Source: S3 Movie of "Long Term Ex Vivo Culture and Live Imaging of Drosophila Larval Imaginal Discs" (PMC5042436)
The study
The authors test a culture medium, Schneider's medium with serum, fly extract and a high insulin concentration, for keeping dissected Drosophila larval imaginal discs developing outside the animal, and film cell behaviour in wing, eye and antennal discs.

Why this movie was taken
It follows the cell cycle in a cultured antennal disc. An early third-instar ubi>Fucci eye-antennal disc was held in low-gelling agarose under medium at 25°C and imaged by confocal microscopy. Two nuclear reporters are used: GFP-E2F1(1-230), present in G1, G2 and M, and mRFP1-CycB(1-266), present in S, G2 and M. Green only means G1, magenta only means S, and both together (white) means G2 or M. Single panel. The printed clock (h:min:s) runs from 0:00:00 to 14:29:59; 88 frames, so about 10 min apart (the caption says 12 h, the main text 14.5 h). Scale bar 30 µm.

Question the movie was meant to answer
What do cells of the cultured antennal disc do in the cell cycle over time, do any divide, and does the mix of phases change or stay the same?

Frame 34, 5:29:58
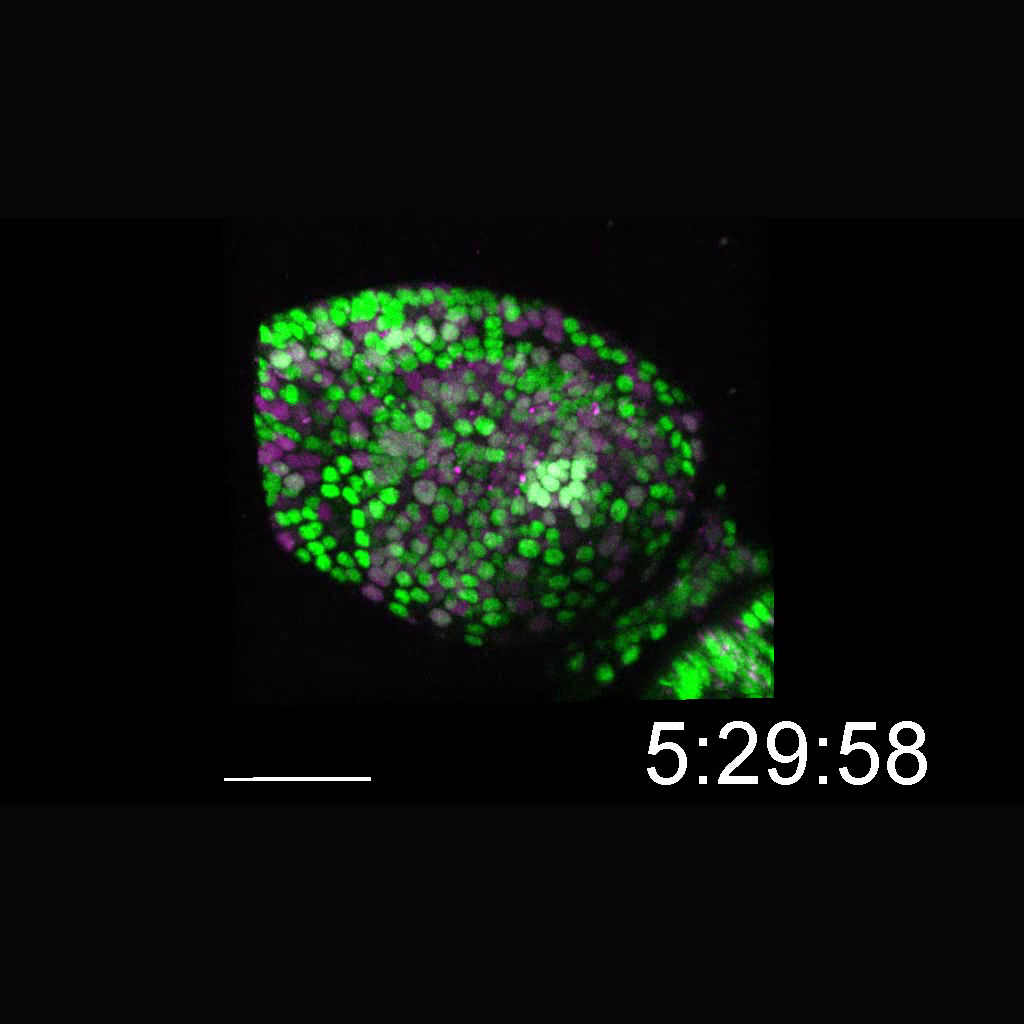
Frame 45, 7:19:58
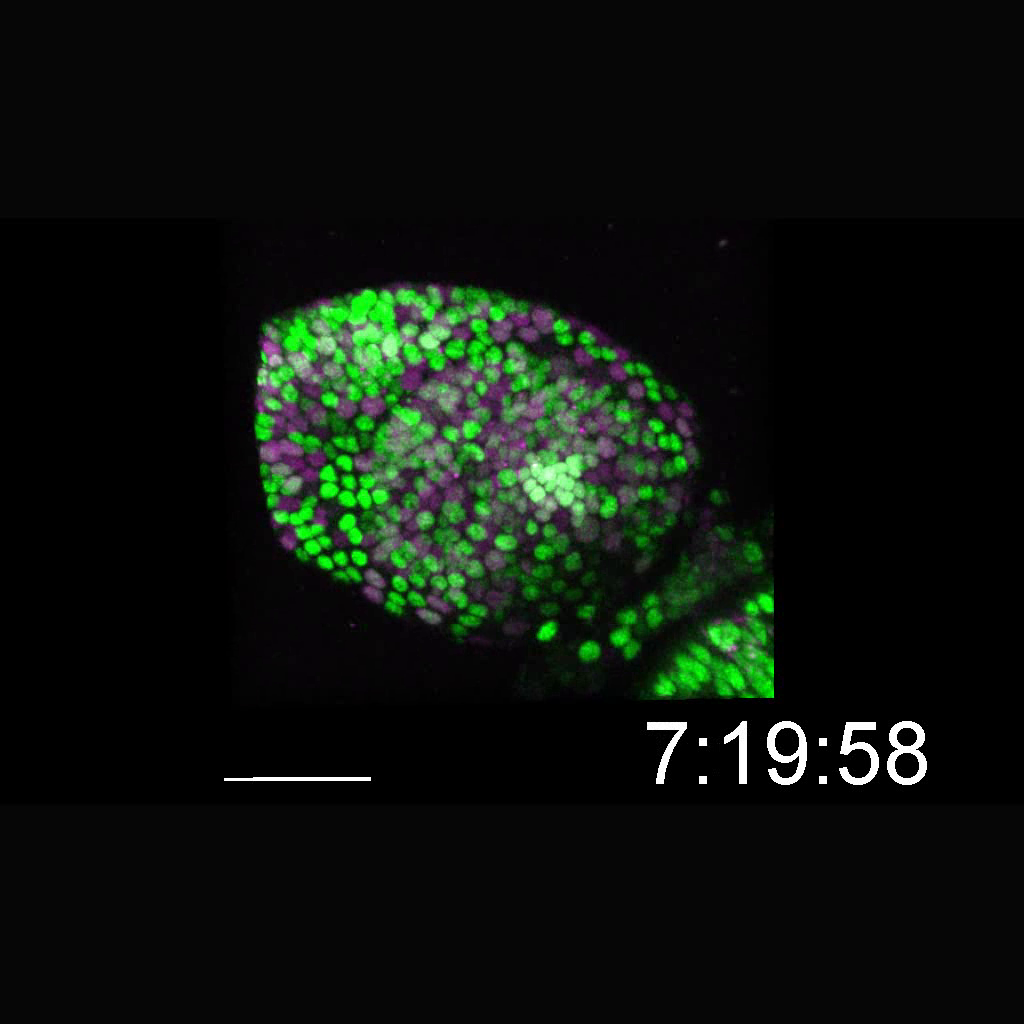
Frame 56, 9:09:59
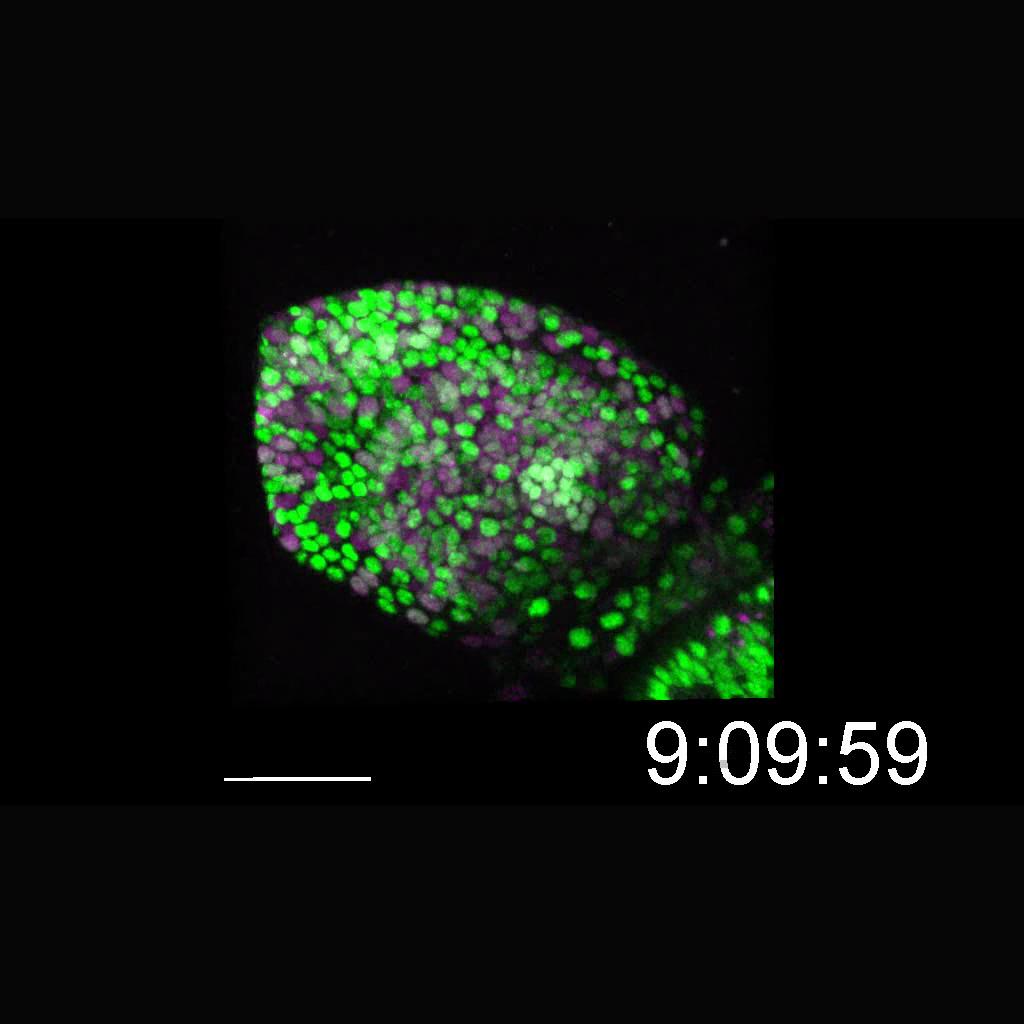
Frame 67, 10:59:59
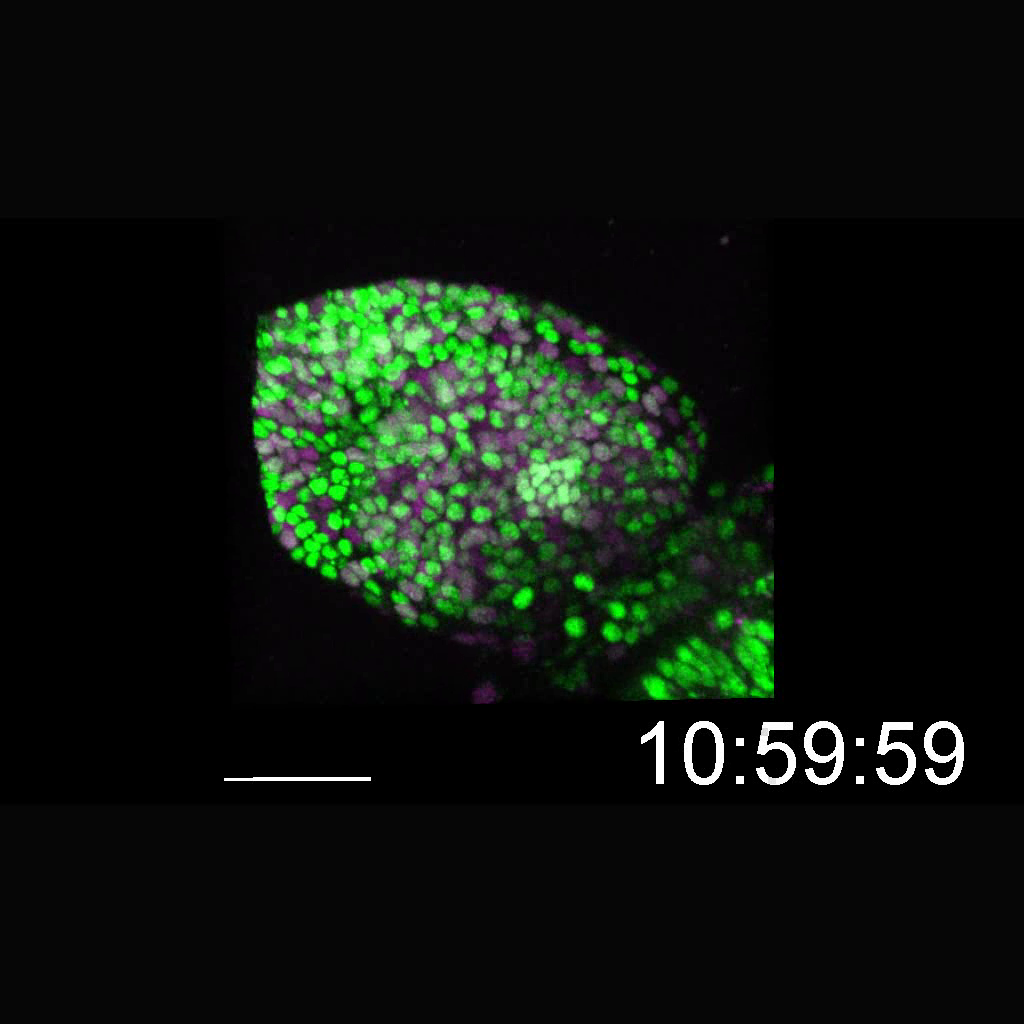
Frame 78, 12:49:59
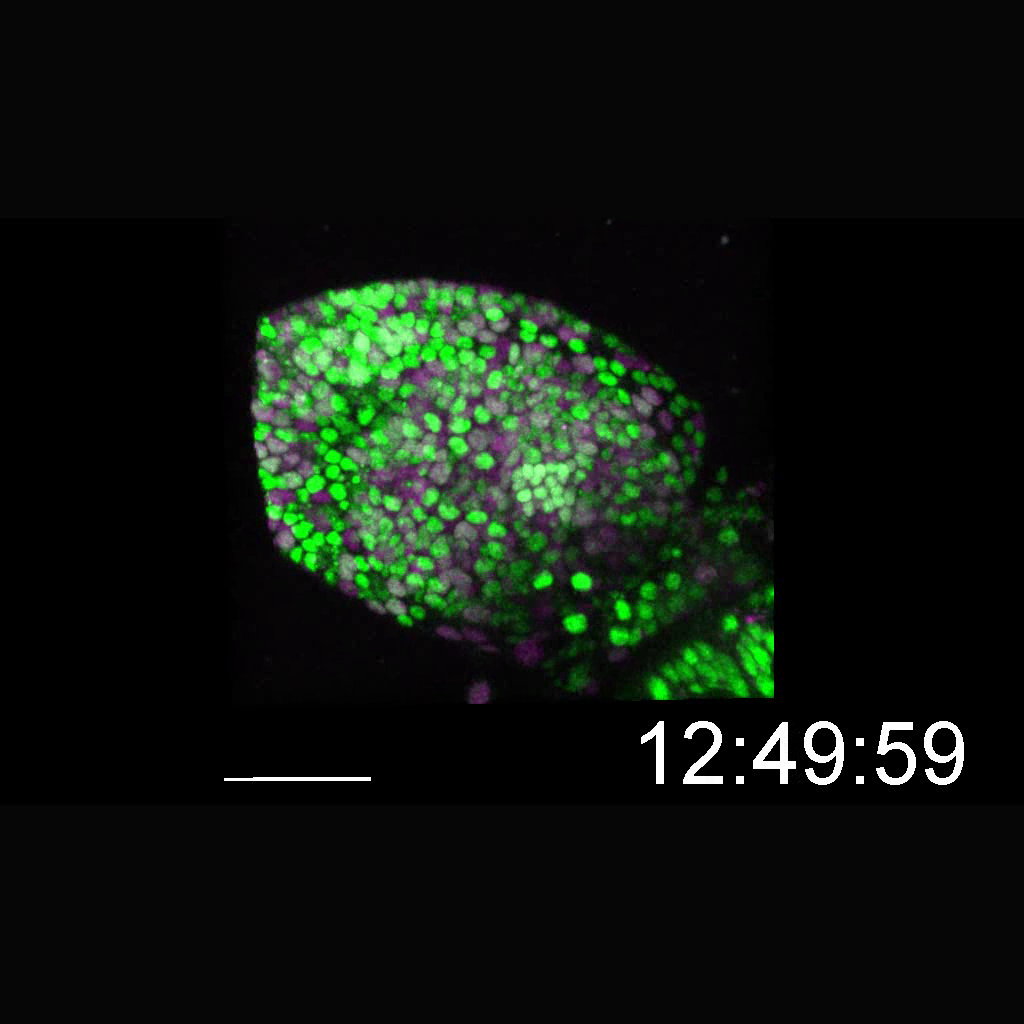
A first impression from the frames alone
The G1 group compacts before its members fragment, which suggests crowding-driven elimination. Seen: nuclei that were spaced apart draw together between about 6:00 and 7:20, look angular and pressed against each other until about 8:40, and then several break into GFP-E2F1-only specks from about 9:00, while neighbours nearer the margin survive. Earlier divisions beside the group added daughters next to it. Established: in other fly epithelia, compaction can trigger loss of cells. Inference: local crowding or folding may select these cells. Simple culture stress, or a shared developmental death programme, is an alternative.

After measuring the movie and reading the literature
No sign that crowding chose dying cells
In one movie of a cultured fly antennal disc, eight of eleven followed cells drew modestly together and four of the eleven later broke up, but those four were not measurably more crowded than the other seven, so a link between crowding and death is not shown.

The decisive tests are missing: this movie has no membrane or caspase marker, shows one projected view, and no other opened movie can repeat the case. What can be asked is whether the cells that died were the crowded ones.

I tracked eleven mostly green nuclei. The upper eight draw together: the area enclosing them falls 41% between 4:30 and about 9:00. Against sets of eight nuclei elsewhere, this is unusual from 4:30 to 6:10 (0.74 of the starting area; control 0.97), but not clearly so from 6:10 to 7:20 (0.88, rank 8%) or later (0.90, rank 27%). Nearly two thirds of it is complete by the start of the period named by the first reader. It is mild: neighbour spacing goes from 18.5 to 16.8 px. Nuclear size is mixed, with some falling and some rising.

Four of the eleven break up: B, H and I between about 9:00 and 9:20, and G at about 10:10. I withdraw a fifth, F, because a nucleus remains in its place. The margin is not spared; at least one nucleus there breaks up in the same window.

Crowding does not separate dead from surviving. Territory per nucleus beforehand was 467 px² for the four and 437 px² for the other seven (P = 0.70); the first three to die ranked second, fourth and fifth loosest of eleven. One measure leans the other way: the four kept 0.81 of their early territory against 0.86 (P = 0.33), and G lost most of all. With four deaths, a modest effect could be missed. The crowding link is therefore unsupported, not disproved.

What caused the deaths is untested. The authors' staining shows caspase-positive cells in cultured eye-antennal discs rising well above in vivo between 6 and 12 h, which covers this time, so culture stress is my leading inference at about 50%. Against it, the staining used somewhat older discs, two other regions viewed here showed no comparable break-ups, and magenta specks lie at this site from the first frame. If those are debris, cells died here before culture could matter; a local developmental or damage cause gets about 25%.

Crowding-driven elimination and clustered apoptosis are both described elsewhere with suitable sensors, and increased death in this culture is in the source paper. What remains new is only one mild local contraction followed by four deaths. A membrane marker with a caspase sensor in several discs would test it.

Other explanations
1. Developmental death or early damage at this site (about 25%). For: magenta specks at time 0; in vivo caspase-positive cells in the antenna at +12 and +18 h; deaths local. Against: stage and position cannot be matched; the identity of the specks is untested.
2. Crowding-driven elimination (about 10%). For: contraction over frames 28-38 exceeds nearly all control sets and precedes death by about 3 h; the relative compaction of the four dying cells leans the right way, 0.81 against 0.86, and G lost most of all 11 (0.64). Against: P = 0.33 and 0.70; the first three to die were second, fourth and fifth loosest of 11; strongly compacted F (0.68) and D (0.73) still show nuclei at frames 66-68; a cell outside the group died. Four deaths give little power, so a link is unsupported, not disproved.
3. Signalling-linked clustered apoptosis (about 5%). For: three deaths within about 20 min. Against: B, H and I are not neighbours; no ERK readout.
4. Other or undecided (about 10%), including loss of nuclei from view by moving in depth; the specks argue against that.
Separate point: tilt or folding in a projected view may produce part of the apparent compaction. Disc area changes by only about 5% and control sets do not shrink over frames 28-38, but local tilt is untested.

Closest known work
Nearest for the deaths: PMC5042436 (source, opened by passages): increased caspase-positive cells in cultured eye-antennal discs by 12 h; same system, fixed tissue, no tracked deaths.
Nearest for the mechanism: PMC12992536 (opened by passages): notum midline compression promotes elimination, with compaction-sensitive EGFR signalling; it cites Moreno 2019 and Levayer 2016. Same: the proposed mechanism. Differs: pupal notum, strain and elimination measured; here crowding does not predict fate.
PMC11472926 (opened by passages): clustered apoptosis of pupal larval epidermal cells linked to loss of ERK pulses. Same: near-simultaneous nuclear breakdown. Differs: neighbouring cells, ERK sensor, simulations.
PMC4791483 (Levayer 2016): tried, not in the open collection, not read.
PMC4848481 (abstract only): crowding kills scribble-depleted MDCK cells through p53.
PMC4159298 (abstract opening only): limits of standard wing disc culture.
Left as new: only a description of one mild local contraction followed by four deaths in one movie; no mechanism.

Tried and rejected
Disc-wide green speck detector: fired on normal nuclear texture (47 hits in frame 1, 179 in frame 87), so there is no valid disc-wide death count; break-ups were scored by eye without blinding. Its magenta hits match visible specks at this site in early frames. First crop missed the group. Tracks after frame 55 are unreliable (I follows a fragment; D may take over B's remains), so later fates are by eye. Track m5 duplicated m1 and m7 failed; both dropped. The five-cell comparison including F (P = 0.45 and 0.13) is withdrawn as a main test, because F is not clearly dead. Frame-to-frame differences show no repeated frames; mean red fell about 22% to frame 31 and then partly recovered, mean green rose, so bleaching of red is not excluded. Green is saturated in the group, so intensity was not used and areas are approximate.

